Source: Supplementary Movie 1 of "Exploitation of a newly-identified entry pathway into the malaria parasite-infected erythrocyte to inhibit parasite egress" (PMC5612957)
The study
The authors grow the malaria parasite Plasmodium falciparum in human red blood cells (erythrocytes) in culture. They add heparin, a highly charged natural polymer, and use live microscopy to study the end of the parasite's cycle inside the cell. At that stage the infected cell is called a schizont: it holds daughter parasites (merozoites) enclosed by two membranes, that of the parasitophorous vacuole and that of the erythrocyte.

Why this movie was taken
To follow a single infected cell over time in medium with heparin at 100 µg/ml, at 37 °C in a sealed chamber. The parasite is the laboratory strain NF54. It is a single-panel differential interference contrast (DIC) view in grey, taken on a laser-scanning confocal microscope; there is no fluorescent marker. The printed clock runs from 0.00 to 485.77 s over 69 frames, on average about 7 s apart (the spacing may not be even). No scale bar is visible in the first and last frames.

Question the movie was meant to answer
What happens to the infected cell and to the merozoites in it at the end of the cycle when heparin is present?

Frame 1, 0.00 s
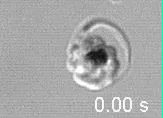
The infected erythrocyte holds a late schizont, and both cell and parasite still appear closed. Over about two days *P. falciparum* digests most of the host's haemoglobin and divides into some 16–32 merozoites around a residual body. The waste haem is crystallised as haemozoin, almost certainly the dense dark mass near the centre. The lumpy material around it fits packed merozoites, though single ones cannot be counted with confidence. The parasite lies to one side, leaving a smooth crescent of host cytosol under a continuous erythrocyte edge; on the opposite side the outline is knobbly, probably because merozoites press against the membrane. DIC does not resolve the vacuole membrane, so its integrity can't be judged.

In other work, egress begins when the parasite kinase PKG triggers release of the protease SUB1 into the vacuole. The vacuole membrane breaks first; proteolysis then weakens the host's spectrin skeleton, and the erythrocyte membrane ruptures, scattering merozoites within seconds to invade new cells. Heparin is known to block invasion by binding merozoite surface proteins such as MSP1. This experiment asks whether it also alters the preceding step: whether the membranes open, and whether merozoites separate and disperse. No merozoites lie free outside the cell, so egress has not visibly begun.

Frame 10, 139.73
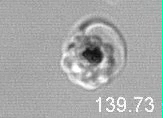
The schizont stays closed for this first 140 s: the erythrocyte edge remains continuous, a crescent of host cytosol persists and no merozoite lies outside. The host membrane has therefore not visibly ruptured.

The crescent nevertheless narrows slowly, by about a tenth, while the cell itself becomes only about 2% narrower. In other work, schizonts change shape for 6.8 min on average before egress: the vacuole swells and the host cytoplasm visibly shrinks (PMC3564835). The narrowing here is in that direction, but a slow roll of the cell could also produce it.

Inside, the parasite mass changes slowly. Its border grows more lobed, especially next to the upper end of the crescent and along the knobbly side, and rounded lumps stand out better below the haemozoin. The haemozoin changes outline but not clearly size, and stays in one clump, as expected if the crystals are still held together in the residual body. Merozoites may be loosening from one another or shifting against the vacuole membrane, although a small roll or a change in focus could look the same. Nothing yet can be attributed to heparin.

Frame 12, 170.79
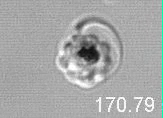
The schizont is still closed at 171 s, so the host membrane has not visibly ruptured. The whole cell drifts slightly, and the parasite mass, haemozoin and crescent of host cytosol move with it as one unit. The erythrocyte edge around the crescent keeps its strong DIC contrast, giving no sign that the cell has lost much haemoglobin, since leakage would bring its refractive index closer to that of the medium.

The clearest change is modest: the side where the parasite meets the cell edge becomes more scalloped, with a sharper indentation between neighbouring bulges. Merozoites may be pressing more individually against a softening host membrane and skeleton, but a small roll of the cell could look the same. The haemozoin changes outline slightly yet remains one clump, so the residual body has probably not broken up. No merozoite has escaped, and this delay cannot yet be assigned to heparin because the moment of the egress trigger is unknown.

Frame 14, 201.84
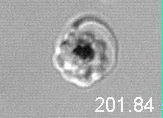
The schizont is still closed at 202 s: its host-cell edge remains continuous around the crescent and no merozoite lies outside. The parasite mass and its single haemozoin clump drift together with the cell, so the residual body still appears to hold the crystals in place.

The host cytosol keeps shrinking back along the crescent, which loses nearly a tenth of its width in this interval and is now about a fifth narrower than at the start. Part of this comes from the parasite where its mass meets the upper-left end of the crescent: a lobe there moves outward and partly fills the former notch, leaving a rounder outline. The vacuole swelling and loss of host cytoplasm that precede egress in other work would do this. Merozoites shifting inside a more pliable host cell, or a slow roll, remain possible.

The scalloping stressed at 171 s has softened on the lower-left side, which weakens my suggestion that merozoites were pressing individually through a softening skeleton. The crescent edge keeps its contrast, so major haemoglobin leakage remains unlikely. No effect of heparin can be read from this yet.

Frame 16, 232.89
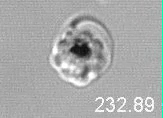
The schizont remains closed at 233 s: the erythrocyte edge is continuous around the crescent and no merozoite lies outside, so host-membrane rupture has still not begun visibly. The whole cell drifts sideways, carrying the parasite and its single haemozoin clump with it.

Within that shared movement, the parasite mass rearranges modestly. Its border facing the crescent was a fairly continuous band and now resolves into a rounded upper lobe with a paler, less distinct part below. A cleft between lumps on the side away from the crescent's upper end also stands out more sharply. Merozoites may be loosening from one another, but a slow roll or focus change remains equally plausible, especially as the cell outline becomes slightly more angular at the same time.

The crescent persists and narrows little if at all, so the partial filling noted at 202 s has not progressed into clear vacuole swelling. Its outer edge is still distinct, which argues against major haemoglobin loss. Nothing here separates a heparin effect from an ordinary wait before egress.

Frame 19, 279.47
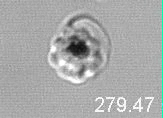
The schizont is still closed at 279 s, with a continuous erythrocyte edge and no merozoite outside, but the parasite mass inside has shifted again. By 248 s the lower-left side regains a distinct bulge with an indentation beside it, and this lasts to the end of the interval. Scalloping here therefore comes and goes over minutes, which fits merozoites shifting beneath a pliable host membrane, or a slowly rocking cell, better than steady weakening of the skeleton.

Facing the crescent, the parasite's rounded lobe flattens into a slanting border. The crescent as a whole does not widen: it narrows by a few per cent more, and the cell becomes slightly slimmer. The slow loss of host cytosol seen since the start has therefore slowed but not reversed.

The crescent's outer edge becomes about a fifth weaker than at 233 s. The drop comes in a single step by 248 s and then holds, which fits a small tilt or focus change better than a continuing haemoglobin leak. The haemozoin stays in one clump, so the residual body probably holds. A heparin effect still cannot be judged before egress.

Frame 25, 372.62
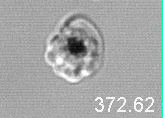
The schizont still has not ruptured at 373 s: the erythrocyte edge can be followed around the crescent and no merozoite lies outside. The host compartment, however, has shrunk further. The crescent loses about a quarter of its width in this interval, mostly between about 295 and 326 s, and is now little more than half as wide as at the start. The cell also becomes slimmer and more egg-shaped.

The parasite rearranges at the same time, mostly in one step between about 311 and 326 s. The haemozoin goes from a broad clump with a separate lobe toward the crescent to a more compact, upright one, and a small bright gap opens in the parasite mass near the crescent's upper-left end. Both changes then persist.

A small turn of the cell could explain that single step. It explains less well a crescent that has narrowed since the first minutes. This resembles the shape change known to precede egress by several minutes, in which the vacuole swells and the host cytoplasm shrinks (PMC3564835), though the parasite mass does not clearly enlarge and DIC does not show the vacuole membrane.

The crescent's outer edge is hardly fainter than at 279 s, which weakens the idea of haemoglobin loss. Any heparin effect remains untested until the membranes open.

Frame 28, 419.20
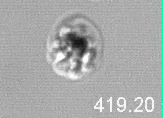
The schizont has abruptly begun egress. It is almost unchanged until 404 s, then transforms by 419 s, making the earlier shifts look minor. The erythrocyte edge loses about 40% of its contrast around the crescent but can still be traced, while the lumps inside stand out sharply with deep gaps between them. The host cell has probably become leaky and is losing haemoglobin, bringing its refractive index toward the medium's while the dense merozoites stay visible. Defocus alone would not readily sharpen the interior while fading the edge.

The knobbly side becomes a smooth, rounded outline and the cell shortens by about a tenth, as if the merozoites no longer pull or press it into bulges. The vacuole membrane has probably broken, letting them shift within the host cell. In other work, vacuole rupture shows in DIC as just this sudden loss of contrast with merozoites becoming more visible and mobile, and permeabilisation of the host membrane coincides with it (PMC5500368), so both steps probably fall within this interval.

The haemozoin spreads into a slanting band but stays connected. No merozoite lies outside, so the host membrane is probably permeable but not yet torn open. Whether heparin prolongs this enclosed state depends on what follows and on untreated cells.

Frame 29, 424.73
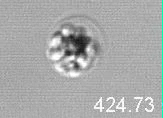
Egress advances within six seconds: the merozoites separate further while still apparently held inside the host cell. Distinct rounded bodies now stand out around the haemozoin, especially on the side away from the crescent, where the mass was blurred at 419 s. They are probably merozoites or small groups of them, freed to shift by vacuole breakdown, although a focus change could sharpen them too.

The erythrocyte goes from egg-shaped to nearly round, and its edge fades to a thin arc around the crescent, where the grey material seen at 419 s has cleared. This strengthens the case for a leaky host cell losing haemoglobin. The arc is still traceable, so the membrane has not collapsed there. Beside the upper-left bodies it is lost against their outlines, so a small tear cannot be excluded.

The left outline is lobed again, so the smoothing noted at 419 s was transient. The haemozoin changes shape but stays central and connected, and no merozoite has clearly dispersed.

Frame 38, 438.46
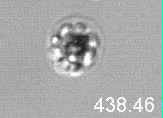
The merozoites keep separating inside a host cell that still encloses them. Single rounded bodies progressively stand out around the haemozoin, and by 438 s they form a loose ring. One toward the former crescent now has a pale gap between it and the haemozoin, and those on the crescent's flank are also more distinct. They are spreading into space once filled by host cytosol, which fits a broken vacuole membrane, although DIC still does not show that membrane directly.

The erythrocyte stays nearly round, and its edge persists as a faint arc. It can now also be glimpsed outside the upper-left bodies, making the small tear I could not exclude at 425 s less likely. A leaky but uncollapsed membrane remains the best reading.

The haemozoin becomes broader and less solid but stays central, so the residual body probably still holds it. No merozoite has escaped at least 19 s after the abrupt change. In other work, a short leaky stage can precede rupture, so this delay alone does not show a heparin effect.

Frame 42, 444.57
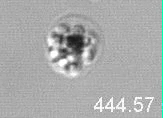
The merozoites are still jostling inside a leaky host cell that has not opened. Most of the rearrangement comes in the first 1.5 s: the haemozoin draws back into a dense, compact clump and the rounded bodies around it shift relative to one another. Movement then slows and the new arrangement largely holds. The broader, less solid haemozoin at 438 s was therefore transient, and probably reflected tilt or focus of the residual body rather than break-up.

The erythrocyte edge stands out as a thin arc well clear of the merozoites nearest the former crescent, with empty-looking space between, while other merozoites lie close to the membrane on the left. They are unevenly spread within one intact-looking envelope, which further weakens the possibility of a tear. The host cell keeps its size to within a few per cent, so the leaky envelope is neither swelling nor collapsing, and the merozoites are rearranging inside a container of nearly constant size.

No merozoite has escaped at least 25 s after the abrupt change. Heparin may be slowing rupture, but one cell cannot show that.

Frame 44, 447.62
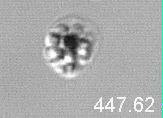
The merozoites regroup again inside a host cell that still has not opened. They barely move for the first 1.5 s, then many shift together in the next 1.5 s. Bodies on the crescent's flank, previously a loose row beneath the membrane, now form a curved group close to the haemozoin. Those on the opposite side stand farther apart, with clearer gaps. This fits merozoites freed from a broken vacuole but still crowded by a pliable envelope. The whole cell jumps sideways by about 4% of its width in the same 1.5 s, so the step may be a roll or a shift of the envelope rather than each merozoite drifting alone by thermal motion; a tether giving way is also possible.

The erythrocyte edge persists as a thin arc over the former crescent, and its flank now looks straighter beside the regrouped bodies. The membrane may have relaxed or been drawn inward there. The haemozoin narrows but remains one clump. No merozoite lies outside, so enclosure has lasted at least 28 s since the abrupt change.

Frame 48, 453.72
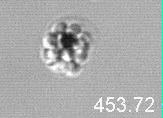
The leaky host cell seems to be settling more closely around its merozoites, without visibly releasing any. Over these six seconds the space between the faint erythrocyte arc and the merozoites of the former crescent narrows slightly. On the flank, the straight stretch of edge is gone within 1.5 s, and the outline later dips between the flank group and the lowest bodies. This fits a slack, pliable membrane draping over merozoites as the cell loses volume, though roll or focus could contribute, and the arc is now so faint that a small opening cannot be excluded.

The merozoites shift gradually, without another coordinated step. Two bodies near the arc and one at the upper flank become more distinct and rounded, yet all keep their places around the haemozoin. That clump loses some of its downward extension but stays central, so the residual body probably holds.

Dispersal has not begun at least 34 s after the abrupt change. Besides the membrane, merozoites sticking to one another or to the residual body could now be holding them together; DIC cannot separate these.

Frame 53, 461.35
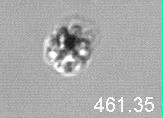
The merozoites keep rearranging inside a leaky host cell that still seems to enclose them. They shift modestly at first, then much more between about 457 and 458 s, when bodies on the left, along the flank and at the bottom change together. Between about 458 and 460 s the knobbly outline on the left rounds up, and a thin, smooth edge can be followed outside the bodies on the left and around the bottom. A single merozoite-sized body now stands apart in the lowest group, with clear space around it, where the mass was blurred before.

The dip between the flank group and the lowest bodies has gone, so the close draping and volume loss I suggested at 453.72 s were not progressive; a pliable envelope changing shape, or a slow roll, fits better.

Near the former crescent, the body at the upper flank pales and lies close to the faint erythrocyte arc, probably by moving outward or out of focus. The haemozoin narrows but remains one central clump, so the residual body probably holds. No merozoite has escaped at least 42 s after the abrupt change, although a small opening beside the faint arc cannot be excluded.

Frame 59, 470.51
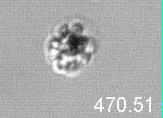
The merozoites make another sudden rearrangement inside the leaky host cell, which still shows no clear rupture. They shift only modestly until about 467 s, then move within the last 3 s. The upper-flank body that had paled first regains a rounded outline beside the faint erythrocyte arc, so it had probably gone out of focus rather than begun to leave. It then disappears from that place, while bright and dark material is redistributed along the flank below. It may have slid under the membrane or turned out of the focal plane, and no free merozoite appears outside.

The lowest group, dominated by one body at 461 s, now resolves into a short row of smaller lumps, and two rounded bodies stand out near the former crescent. Such stop-and-go motion fits merozoites crowded or tethered within a pliable envelope, though a roll of the cell could contribute. The haemozoin looks broader toward the flank, perhaps through overlap with a merozoite, but stays connected. Enclosure has lasted at least 51 s since the abrupt change; whether heparin prolongs it still needs untreated cells.

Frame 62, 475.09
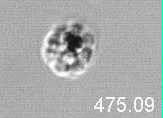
The merozoites go on changing places inside the leaky host cell, and none has clearly escaped. Within the first 1.5 s a rounded, merozoite-sized body stands out sharply in the lowest group. It then blurs into its neighbours by 473.56 s without appearing outside, so it probably turned or moved through the focal plane. A rounded body also returns to the upper flank, above a darker one. The body lost there at 470.51 s had therefore probably left focus rather than the cell.

The haemozoin draws in to a dense, rounded clump, so its broadening toward the flank was transient and the residual body probably still holds the crystals. Around the left and bottom the outline goes from lobed to smooth and nearly round, as expected of a slack envelope still spanning the merozoites, although some of that smooth edge may be a focus effect. The edge is faint on the flank and over the former crescent, where a small opening could be missed.

Enclosure has lasted nearly 56 s since the abrupt change, consistent with delayed dispersal but not proof that heparin causes it.

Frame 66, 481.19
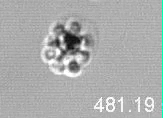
The merozoites are separating into individually visible cells but stay gathered around the residual body, like petals around the haemozoin. By 476.61 s a notch breaks the smooth lower-left outline. A ring-shaped merozoite then emerges on the left by about 480 s, and the one at the bottom becomes sharply rounded in the last 1.5 s. About eight bodies now lie around the clump in this focal plane.

On the left and bottom the outline follows each merozoite's curve, so the smooth envelope stressed at 475.09 s did not last there, and the cell is about a tenth narrower. Over the former crescent, by contrast, the faint erythrocyte edge still arches clear of the merozoites, no weaker than it was soon after leakage. The leaky membrane therefore seems to persist, fitting closely over the merozoites on one side and standing off on the other, rather than having collapsed tightly all round. An opening on the closely fitting side cannot be excluded, and focus may sharpen the bodies.

The haemozoin becomes angular but stays in one piece. No merozoite disperses nearly 62 s after the abrupt change. Heparin, which binds merozoite surface proteins, might help hold the cluster together, but that is a guess without untreated cells.

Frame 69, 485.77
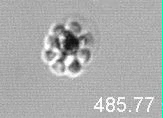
The merozoites end the movie as separate cells that have not dispersed, at least 66 s after the abrupt change. All eight in this focal plane keep their places around the haemozoin, which rounds up but stays in one clump, so the residual body probably still holds the crystals. The merozoite at the bottom, round at 481 s, broadens into a triangle within 1.5 s and then narrows to a pear shape pointing toward the residual body. It has probably turned, or is still tethered there. As it broadens, the notch beside it fills into a smooth shared edge, then returns as its lower-left neighbour rounds up. That fits a pliable membrane lying close over them on this side.

The faint erythrocyte edge still arches over the former crescent, clear of the merozoites, to the end. The leaky host membrane has therefore probably not been shed or torn wide open, and enclosure remains the simplest reason why the merozoites stay together; sticking to one another could add to it.

This cell thus appears to become leaky and its merozoites separate, but release stalls. In other work, permeabilisation precedes host membrane breakage by only seconds (PMC5500368), so the delay here is notable. Whether heparin causes it needs untreated cells, and later dispersal cannot be excluded.

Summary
A *P. falciparum* schizont packs its merozoites around a residual body holding haemozoin, inside a vacuole within the erythrocyte. In other work, the vacuole swells and the host cytoplasm shrinks for several minutes (PMC3564835); the vacuole then ruptures as the erythrocyte membrane becomes permeable, and seconds later that membrane breaks and the merozoites scatter (PMC5500368).

Here the infected cell stayed closed until about 404 s, but its crescent of host cytosol narrowed to little more than half its starting width, with the largest step at 295–326 s, as the cell grew slimmer. This resembles the known pre-egress change, though slow rolling could contribute. By 419 s the erythrocyte edge had lost about 40% of its contrast, and by 425 s about two-thirds, while the merozoites stood out, probably because the vacuole had broken and the host cell had become leaky and lost haemoglobin. From 425 to 475 s the merozoites separated and changed places in fits and starts, within a faint, pliable envelope. By 480–486 s about eight lay in the focal plane like petals around one haemozoin clump. The envelope fitted closely over them on one side but still arched clear over the former crescent. None dispersed.

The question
The movie answers this partly. With heparin present, the host cell apparently became permeable (between 404 and 419 s) and the merozoites separated from one another (438 s onward), yet they remained clustered around the residual body, apparently within the leaky host membrane, at 485.77 s, at least 66 s after the abrupt change. So egress began, but dispersal did not follow in this recording. The frames at 438.46, 461.35 and 485.77 s show this best.

For comparison, a cell in another recording from this study went through a similar change in DIC and burst about 22–27 s later. Its treatment is not stated here, so it is not an untreated control, but it shows that the enclosed stage can be much shorter.

DIC cannot show whether the vacuole membrane broke, whether the erythrocyte membrane has a small opening, or whether adhesion helps hold the cluster together. With one cell, no established untreated control and an early end, the movie cannot show that heparin caused the arrest or that it was permanent.

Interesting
1. The haemozoin stays in one clump and the bottom merozoite narrows toward it late on. Merozoites may remain tethered to the residual body after separating. I have low to moderate confidence; a merozoite membrane dye with three-dimensional imaging could reveal stalks.

2. Merozoites rearrange in sudden steps (clearest at 438–440, 446–448, 457–458 and 470–474 s) separated by quieter periods. Tethers may be giving way, or a slack envelope may be shifting; the whole cell moved sideways in the 446–448 s step. I have low confidence, because rolling or refocusing could mimic it. Faster volumetric imaging with an erythrocyte membrane label would separate these.

3. The host cell shrinks in two phases: it slims by about a tenth over the closed period, then becomes shorter and rounder at leakage, after which its outline changes shape with little further lasting loss. The later persistence of merozoites is thus not simply a progressive collapse of the membrane onto them. I am fairly sure of the smaller outline but not of its cause. Labelled host membrane and a soluble dye in the medium would test leakage and enclosure, with and without heparin and with the protease inhibitor E64, which is known to hold merozoites in a leaky host cell (PMC5500368).

